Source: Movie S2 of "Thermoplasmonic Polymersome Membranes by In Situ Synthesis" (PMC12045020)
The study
The authors grow gold nanoparticles of about 2 nm inside the membranes of polymer vesicles (hybrid polymersomes), measure how they turn laser light into heat, and test them in cultured human glioblastoma cells (T98G line).

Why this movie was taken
It is the live/dead imaging assay of T98G cells incubated with hybrid polymersomes (0.4 ppm gold) and raster-scanned with a 514 nm confocal laser; other movies are controls. Green is calcein, the "live" label; magenta is BOBO-3 iodide, the "dead" label. The grey background appears to be bright-field. Stimulation and low-power imaging scans alternated every 9.25 s for 90 min, giving about 3 min of total 514 nm exposure. The printed clock (0.0 to 179.9 s) matches this cumulative exposure, so it probably does not show elapsed time; the whole movie then spans about 90 min. The laser intensity (0.8 or 0.6 mW per square µm) is not stated for this file. Single panel, 147 frames, scale bar 100 µm.

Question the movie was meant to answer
Do the live and dead labels and the shape of the cells change during laser exposure, and if so when, how and in which cells?

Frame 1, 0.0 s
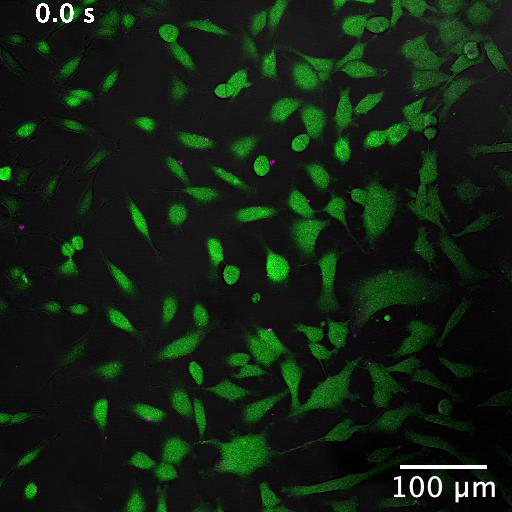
These T98G glioblastoma cells are adherent and, at the start of the laser exposure, almost all of them are alive with intact membranes. Their esterases cleave calcein-AM to charged calcein, which stays in the cytosol only while the plasma membrane holds. BOBO-3 is the opposite test: it is normally excluded, and lights up on nucleic acids once the membrane fails. The cells have been incubated with polymersomes whose membranes carry gold nanoparticles of about 2 nm. The gold absorbs 514 nm light and releases it as heat, so the experiment asks whether repeated scanning heats the cells enough to injure them. The vesicles are not resolved here, so whether they sit on the surface or in endosomes is unknown.

Calcein fills nearly every cell, and most are spindle-shaped or polygonal with tapered processes, which implies working adhesions and cytoskeleton. The broad, flat cells look dimmer, probably because they are thinner, so dimness alone does not mean leakage. A few smooth, round cells still hold calcein; they may be mitotic or loosely attached. BOBO-3 marks only scattered specks far smaller than a nucleus, probably debris from earlier deaths. No cell has a clearly labelled nucleus, so the baseline for death is close to zero.

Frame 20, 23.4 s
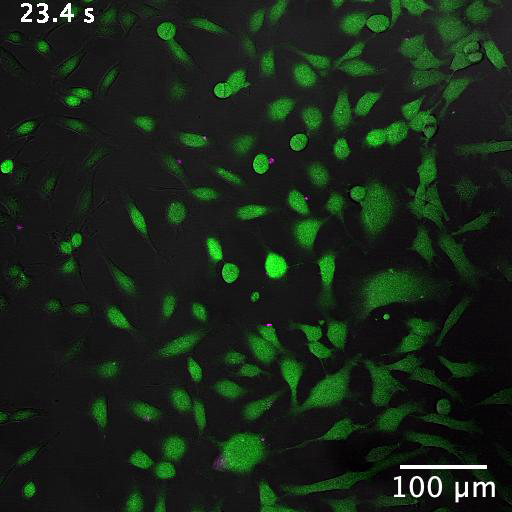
Nearly all the T98G cells keep their plasma membranes sealed, but some are starting to pull in. The broad cell near the scale-bar end of the culture loses its ragged processes and becomes smoother, and several central cells shorten or become more oval as their tapered tails fade. One already plump central cell rounds further and brightens, probably because its calcein now sits in a thicker body. This gradual change, over perhaps 12 min of real time, fits weakening adhesions and cortical contraction, an early sublethal stress response. Gold-generated heat is not needed to explain it: cells with plain polymersomes under the same laser draw in their ruffled edges over the same period too, so light stress or handling is at least as likely.

Calcein falls by about a tenth in the typical cell, and more in some sparse, thin ones, without BOBO-3 entry. The plain-polymersome control dims similarly, so bleaching, slow dye loss or a focus shift is likelier than rupture.

A faint BOBO-3 patch shows beside the broad cell as that edge withdraws, so it may be partly uncovered rather than newly stained; the cell still holds calcein. In the crowded upper cluster a round cell separates into two rounded halves within about 6 min, probably a late division, though a large bleb could look alike.

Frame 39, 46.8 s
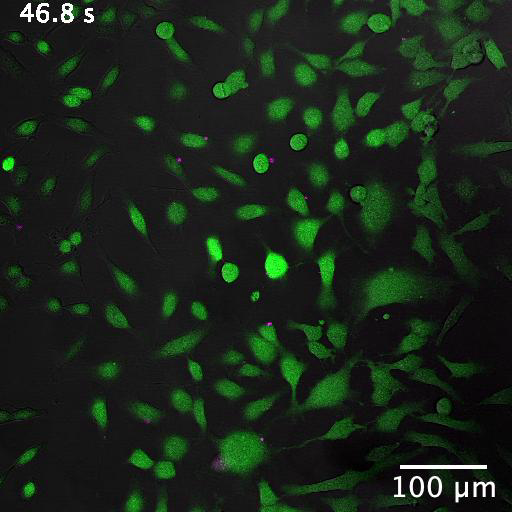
Most of the T98G cells are holding steady: over another 12 min or so of probable real time, the early pulling-in hardly advances. Spindle and polygonal cells keep their outlines, and the two plump central cells still concentrate calcein, so membranes and esterase-derived dye are largely intact. The heat or light dose so far seems tolerable to most of the population.

A few cells on the denser side of the culture diverge. One slender spindle cell falls to about a third of its calcein signal while its neighbours keep most of theirs, so uniform bleaching is a poor explanation. It keeps its outline and takes up no BOBO-3, so a local change in height or focus is as likely as a slow leak. In the crowded upper cluster, the two rounded halves flatten and their surfaces become more textured, which would fit daughter cells spreading after a division, and nearby cells dim slightly. No nucleus there takes up BOBO-3, so death is not shown.

The BOBO-3 patch beside the broad cell grows only a little, and that cell keeps its calcein. Debris or a detached piece of a cell at its edge remain the simplest readings.

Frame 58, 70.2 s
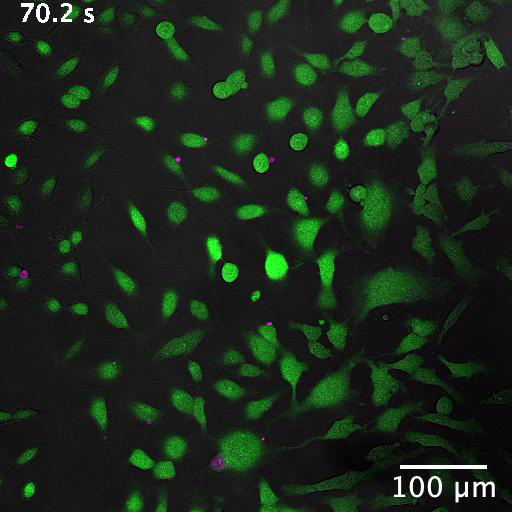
The T98G population still mostly tolerates the exposure, and calcein in the typical cell even recovers slightly, so there is no general leak; continued esterase activity or focus could each contribute. BOBO-3, however, is now reaching nucleic acid in isolated places. In the sparse part of the culture, a BOBO-3 body roughly 10 µm across appears midway through the interval and persists between two small cells that still hold calcein. It could be the condensed nucleus of a neighbour whose membrane has failed, or debris that drifted in.

The patch beside the broad cell grows brighter and more compact, to about 15 µm across, approaching nuclear size. A leaky, dying cell there is now as plausible as debris. The broad cell itself keeps its calcein.

A small calcein-filled vesicle beside the large flat central cell dims slowly, then loses most of its remaining calcein in the last few minutes, and a small bleb on the flat cell's upper edge begins to dim at the same time. Neither shows clear BOBO-3 yet. Both are probably blebs or fragments whose membranes have begun to leak.

In the crowded upper cluster, cells draw into smoother, rounded lobes, which suggests cortical contraction or blebbing. Most spindle cells keep their shape, so injury remains patchy; heat is not separated from light stress here.

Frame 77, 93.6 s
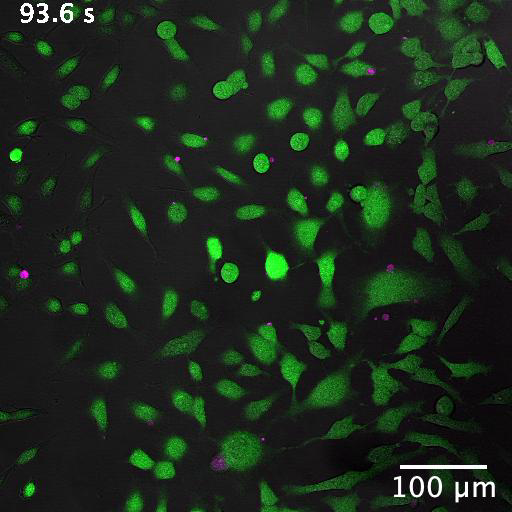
More nucleic acid is becoming accessible to BOBO-3 while the cells beside it stay sealed, so the damage remains small and local. The vesicle beside the large flat cell, already nearly empty of calcein, now gradually takes up BOBO-3. The bleb on that cell's upper edge does the same: it finishes losing its calcein and then labels. Both therefore leaked before the larger BOBO-3 could enter or accumulate visibly, and the bleb belongs to the cell's edge rather than being debris that settled there.

BOBO-3 bodies appear within about 4 min of each other in different places: first on an elongated cell at the denser edge, then on the vesicle and the flat cell's bleb, and last at the tip of a spindle cell near the crowded cluster. All are smaller than a nucleus, and their hosts keep calcein. Ruptured blebs fit best; attached apoptotic fragments remain possible for the first and last.

In the sparse region, the BOBO-3 body brightens and rounds up, fitting continued dye binding to condensed chromatin. A bright round cell nearby drifts without losing calcein, so it is loosely attached, not dead. The slender spindle cell that had dimmed regains about twice its signal, so its earlier fading was reversible and not membrane failure. Most spindle cells hold their shape.

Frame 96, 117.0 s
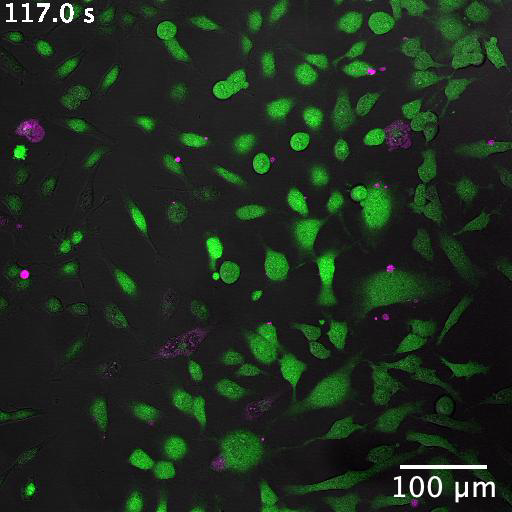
The T98G culture moves from local damage to whole-cell death: several cells lose their membrane barrier, and for the first time BOBO-3 spreads through cell bodies that held calcein. The first is a cell at the sparse edge, at about 110 s. Its calcein drains over probably 4 min, BOBO-3 fills it almost at once, and the body swells into a smooth rounded lobe. The cell beside the crowded cluster follows within a few minutes and grows lobes, then the large spindle cell in the sparser half and a cell lower in the culture.

The spindle shows a slower version of the same order. Its calcein fades over probably 6 min, and granular BOBO-3 follows about 2 min later around the centre, where some calcein remains. This suggests a gradually widening leak, with BOBO-3 probably binding cytoplasmic RNA before it clearly fills the nucleus. A few other cells have so far only emptied of calcein.

The dying cells keep their footprint or swell, which fits lytic, necrosis-like permeabilisation better than apoptotic shrinkage. The bright central cell loses more than a third of its calcein over the last 4 min or so without BOBO-3 entry, so it may be starting to leak. An oblong cell near it buds a calcein-filled bleb while still sealed, so blebbing can come before failure. Neighbours stay sealed, perhaps because vesicle load or heat sensitivity varies between cells.

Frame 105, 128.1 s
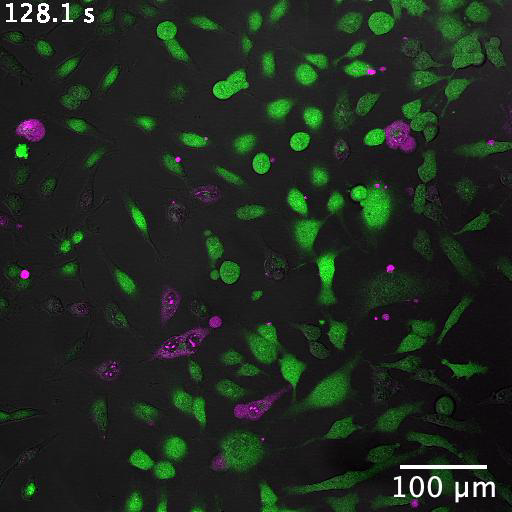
The T98G cells are now dying in succession, as small leaks widen into full permeabilisation. Several cells that had only lost calcein, mainly in the sparser half, now take up BOBO-3. In these cells, at least, early calcein loss marked membrane failure rather than bleaching. The bright central cell, polygonal in outline, goes on draining until it is nearly empty over probably 5 min of real time and gains only faint BOBO-3 by the end, the same order as the large spindle cell. The oblong cell near it, which had budded a calcein-filled bleb, adds a second one and then starts to dim.

In the large spindle cell and the lower one, BOBO-3 strengthens through the cytoplasm and in bright spots inside the nuclear region. The spots are probably RNA-rich nucleoli, which supports the RNA-binding idea. Smooth, BOBO-3-filled balloons then swell from their ends after entry, and the lobes on the dying cell beside the crowded cluster enlarge. Similar balloons form as the membrane loses integrity in pyroptotic macrophages [PMC6294780]; here they fit osmotic swelling and cortical detachment in lytic death.

The large flat cell and a pair of small ovals below the centre dim without clear BOBO-3 entry and are probably leaking. Many bright neighbours remain sealed.

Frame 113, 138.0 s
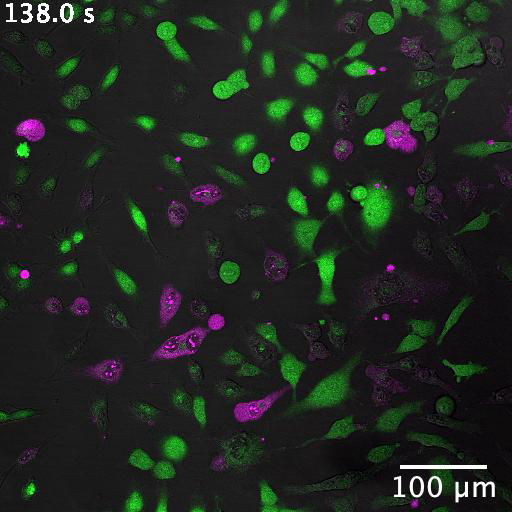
Membrane failure is now spreading through the T98G population: within probably 5 min of real time, cells on the denser side, spared until recently, empty of calcein and admit BOBO-3. The large flat cell and the pair of small ovals below the centre confirm the leak suspected earlier. The flat cell takes up faint BOBO-3 across its whole footprint, still spread, and the ovals label late in the interval as one of them swells a lobe.

A plump cell left of the ovals drains steadily over about 3 min, its last calcein persisting near the nucleus, while the cell touching it stays filled. Each cell thus seems to fail on its own schedule. The broad cell near the scale bar is also emptying without clear BOBO-3 entry, so the patch beside it long preceded its own failure.

Earlier casualties in the sparse half bind more BOBO-3. Many compact, bright cells remain sealed; their smaller surface relative to volume may slow dye loss, but vesicle load could differ too.

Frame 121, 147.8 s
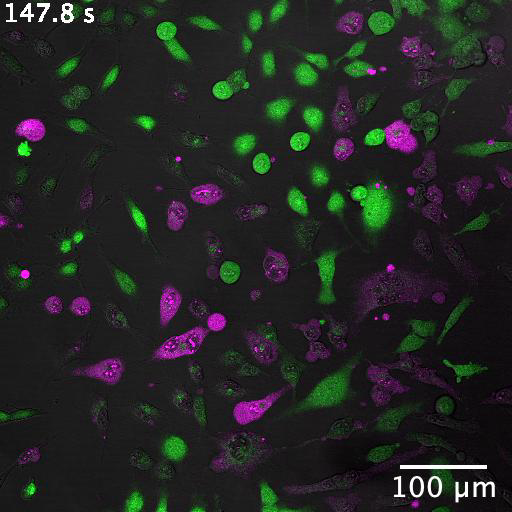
Membrane failure keeps spreading among the T98G cells, with leak and dye entry still separate steps. Over probably 5 min of real time, another polygonal central cell drains calcein steadily until almost empty, yet gains no clear BOBO-3. The plump cell beside the ovals has passed that stage: BOBO-3 now strengthens through its body, while its previously filled neighbour and the next cell below empty in turn. Contact may spread stress, but similar dose or vesicle load would also explain this.

The broad cell near the scale bar now takes up BOBO-3, mainly in its peripheral cytoplasm, while some calcein persists near the nucleus. This confirms its failure. The large flat cell labels more strongly and swells a BOBO-3-filled lobe at its edge, another late balloon.

Two compact cells lower in the culture lose most of their calcein while the round cell beside them stays filled, so compactness alone does not protect. Many cells remain sealed, including several in the centre.

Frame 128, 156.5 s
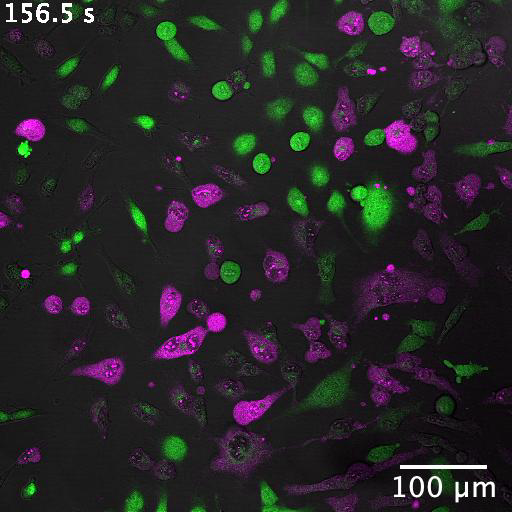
Permeabilisation keeps recruiting new T98G cells while those already leaking move on to dye entry. The polygonal central cell that had emptied without labelling now admits faint BOBO-3 about midway through these probably 4 min, so its calcein loss was an early membrane leak. The elongated cell just below it drains steadily and is nearly empty by the end, still without clear BOBO-3. Several emptied cells in the sparser half also gain BOBO-3.

The spindle cell beside the crowded cluster loses its calcein roughly half an hour of probable real time after BOBO-3 bodies appeared at its tip. Those bodies therefore did not mark immediate failure, though they may have reflected local injury. Much of the crowded cluster empties too.

The large flat cell binds more BOBO-3 as its edge lobe enlarges, consistent with continuing osmotic swelling. Many rounded or compact central cells remain sealed; one keeps its calcein although the cell touching it has emptied, so contact alone does not transmit failure.

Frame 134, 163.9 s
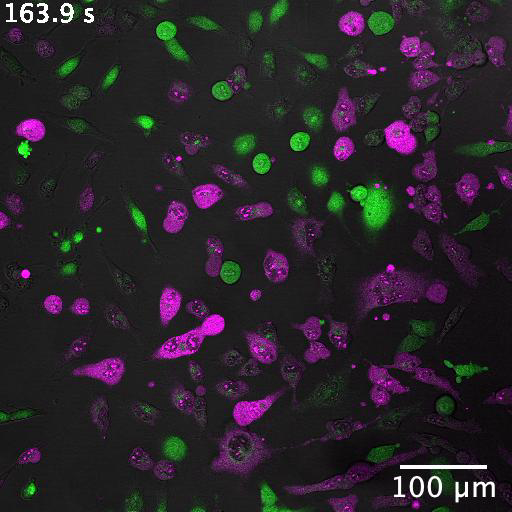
Membrane failure now takes in much of the upper central group of T98G cells, most of which had stayed sealed. Over probably under 4 min of real time, several drain one after another: a broad cell high in the group dims first, then its neighbour above and the oval cell touching a strongly BOBO-3-filled one, and finally a plump cell lower down. None of these admits clear BOBO-3 yet, so these are probably early leaks. The spindle cell beside the crowded cluster, already emptied, does now admit BOBO-3 through its body. The large triangular cell lower in the culture also loses most of its calcein. The staggered timing within one area suggests that accumulated damage crosses a cell-specific threshold, and argues against a sudden focus or bleaching change.

The polygonal central cell, drained earlier, gains more BOBO-3. The balloon on the large spindle cell becomes broadly continuous with the cell body, probably as the cortex at its neck gives way.

In the sparse region, two small, round cells that have held calcein throughout stay filled, while new calcein-filled beads swell on the ragged processes around them. These are probably sealed varicosities or blebs of collapsing processes. Several smooth, round cells and the brightest large central cell still hold calcein.

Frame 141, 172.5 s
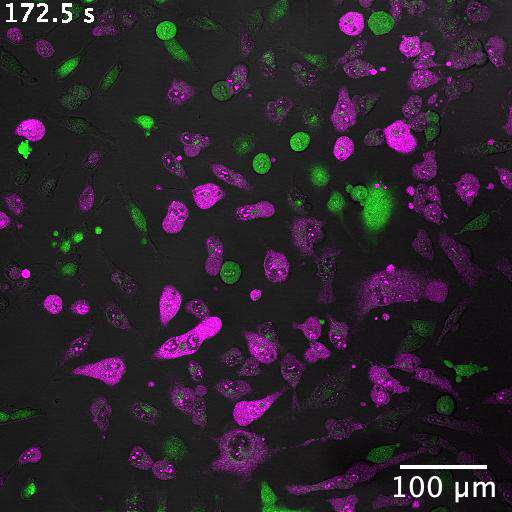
More of the upper central T98G cells go from leak to dye entry. The broad cell high in the group and the oval cell touching a strongly BOBO-3-filled one, both drained earlier, gradually admit BOBO-3 over probably 4 min, and the neighbour above the broad cell begins to label and swells a lobe; bright spots show in the nuclear region of the broad cell. Their calcein loss was therefore early membrane failure. The elongated cell below the polygonal central cell also labels faintly.

Other cells enter the leaking stage. Two more ovals dim steadily, one small cell retains calcein mainly near its centre, and the long spindle at the denser edge largely empties. The smooth, round cell touching a BOBO-3-filled one goes on dimming to about half, and another round cell lower in the culture also fades, so rounding delays failure at best. Other round cells stay bright, which argues against uniform bleaching.

The large spindle cell's balloon merges further with its body as the neck widens. The brightest central cell keeps its calcein, but the rounded cell or bleb beside it becomes lobed and dimmer, probably through cortical contraction or partial leakage.

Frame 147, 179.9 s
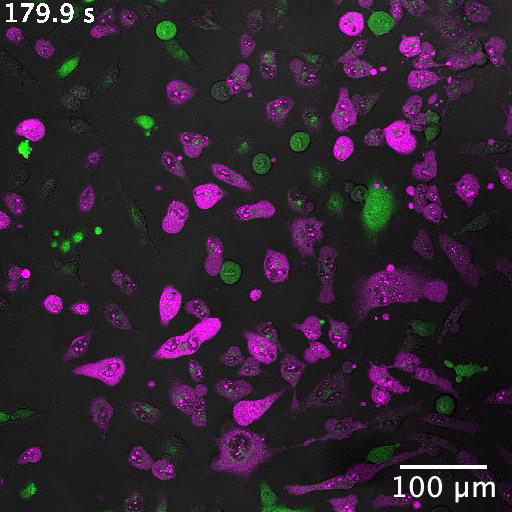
By the end of the exposure most of the T98G population has lost its membrane barrier, and failure is reaching the rounded holdouts. Roughly 85 to 90 per cent of the cells that could be followed have lost more than half of their calcein, and about three quarters have admitted BOBO-3. Over probably under 4 min of real time, two smooth, round central cells dim gradually without BOBO-3 entry, as do two compact cells near the brightest central cell. Other round cells stay bright, so cell-specific leakage fits better than bleaching.

The lobed body beside the brightest cell empties almost completely, favouring the leakage suggested earlier. The round cell touching a BOBO-3-filled one is nearly drained yet still unlabelled. Meanwhile the elongated cell below the polygonal central cell, and several cells above the centre, progress to clear BOBO-3 labelling, again after calcein loss.

The brightest central cell has begun to dim slightly but still holds calcein, as do some spindles and the small beads. The long lag before widespread failure suggests accumulated damage. In the control movies, plain polymersomes under the same laser leave almost every cell filled with calcein, and without the laser only a few cells label late. Death on this scale therefore needs both the gold and the light, which makes gold-generated heat the leading cause, although no temperature is measured in these cells.

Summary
T98G cells hold calcein and exclude BOBO-3 while their plasma membranes are sealed. In principle, membrane-borne gold turns 514 nm light into local heat that can damage this barrier. At 0 s almost all cells are calcein-filled. By 23.4 s some retract processes and round up, and most then tolerate exposure until at least 93.6 s, while BOBO-3 labels only isolated bodies, blebs and small fragments. Some of these blebs lose their calcein before they label. Whole-cell failure begins at about 110 s of cumulative exposure, probably 55 min of real time. Cells typically lose calcein first and admit BOBO-3 later, by about 6 min in the median cell; the dye spreads through the cytoplasm and into bright spots in the nuclear region. The first failures lie mainly in the sparser half, but over the whole movie position does not predict when a cell fails. By 156.5 s death is widespread. By 179.9 s roughly 85 to 90 per cent of followed cells have lost most of their calcein and about three quarters have taken up BOBO-3. Many dying cells keep their footprint and swell lobes, which fits lytic death better than apoptotic shrinkage.

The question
Yes: both labels and cell shape change, and the movie shows when, how and in which cells clearly. Shape changes first (0 to 23.4 s), without widespread death, and this also happens with plain polymersomes under the laser, so it is not a sign of gold heating. Calcein loss followed by BOBO-3 entry begins in single cells by 117.0 s, is established by 128.1 s, widespread by 156.5 s and affects most cells by 179.9 s. Spindle, polygonal and broad cells all fail. Several round cells and one large, bright central cell still hold calcein at the end, although some of these are fading. In the control movies, one field each, plain polymersomes under the laser leave nearly all cells calcein-filled with no whole-cell BOBO-3, and without the laser only a few cells label, late. Mass death thus needs gold and light together. Heat is the leading cause, but temperature was not measured in the cells and vesicles are not resolved, so a gold-dependent photochemical effect is not excluded.

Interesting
Calcein loss precedes visible BOBO-3 by minutes, in blebs as well as in whole cells. The membrane may pass through a partial-leak stage, though calcein export and slow BOBO-3 binding could exaggerate the gap. I am confident of the order, but not of the mechanism. Dextrans of graded size, added outside, would measure the opening.

Blebs come in two kinds. Some cells bud calcein-filled blebs while still sealed, and cells in the plain-polymersome control do so too, late on. Dying cells swell BOBO-3-filled balloons after entry, and the one on the large spindle cell merges with its body between 128.1 and 179.9 s. Pyroptotic macrophages also balloon as the membrane loses integrity [PMC6294780]. Small solutes may equilibrate while trapped macromolecules draw in water as the cortex detaches. I am fairly confident of the timing and moderately of the cause. Osmoprotectants such as PEG, with membrane and actin reporters, would test it.

Touching cells can fail far apart: at 179.9 s a round central cell holds calcein against a BOBO-3-labelled neighbour. Uptake, repair capacity or cell-cycle state may set the threshold. The difference is clear; its cause is a guess. Labelled polymersomes and a cell-cycle reporter would let load and state be correlated with failure time.

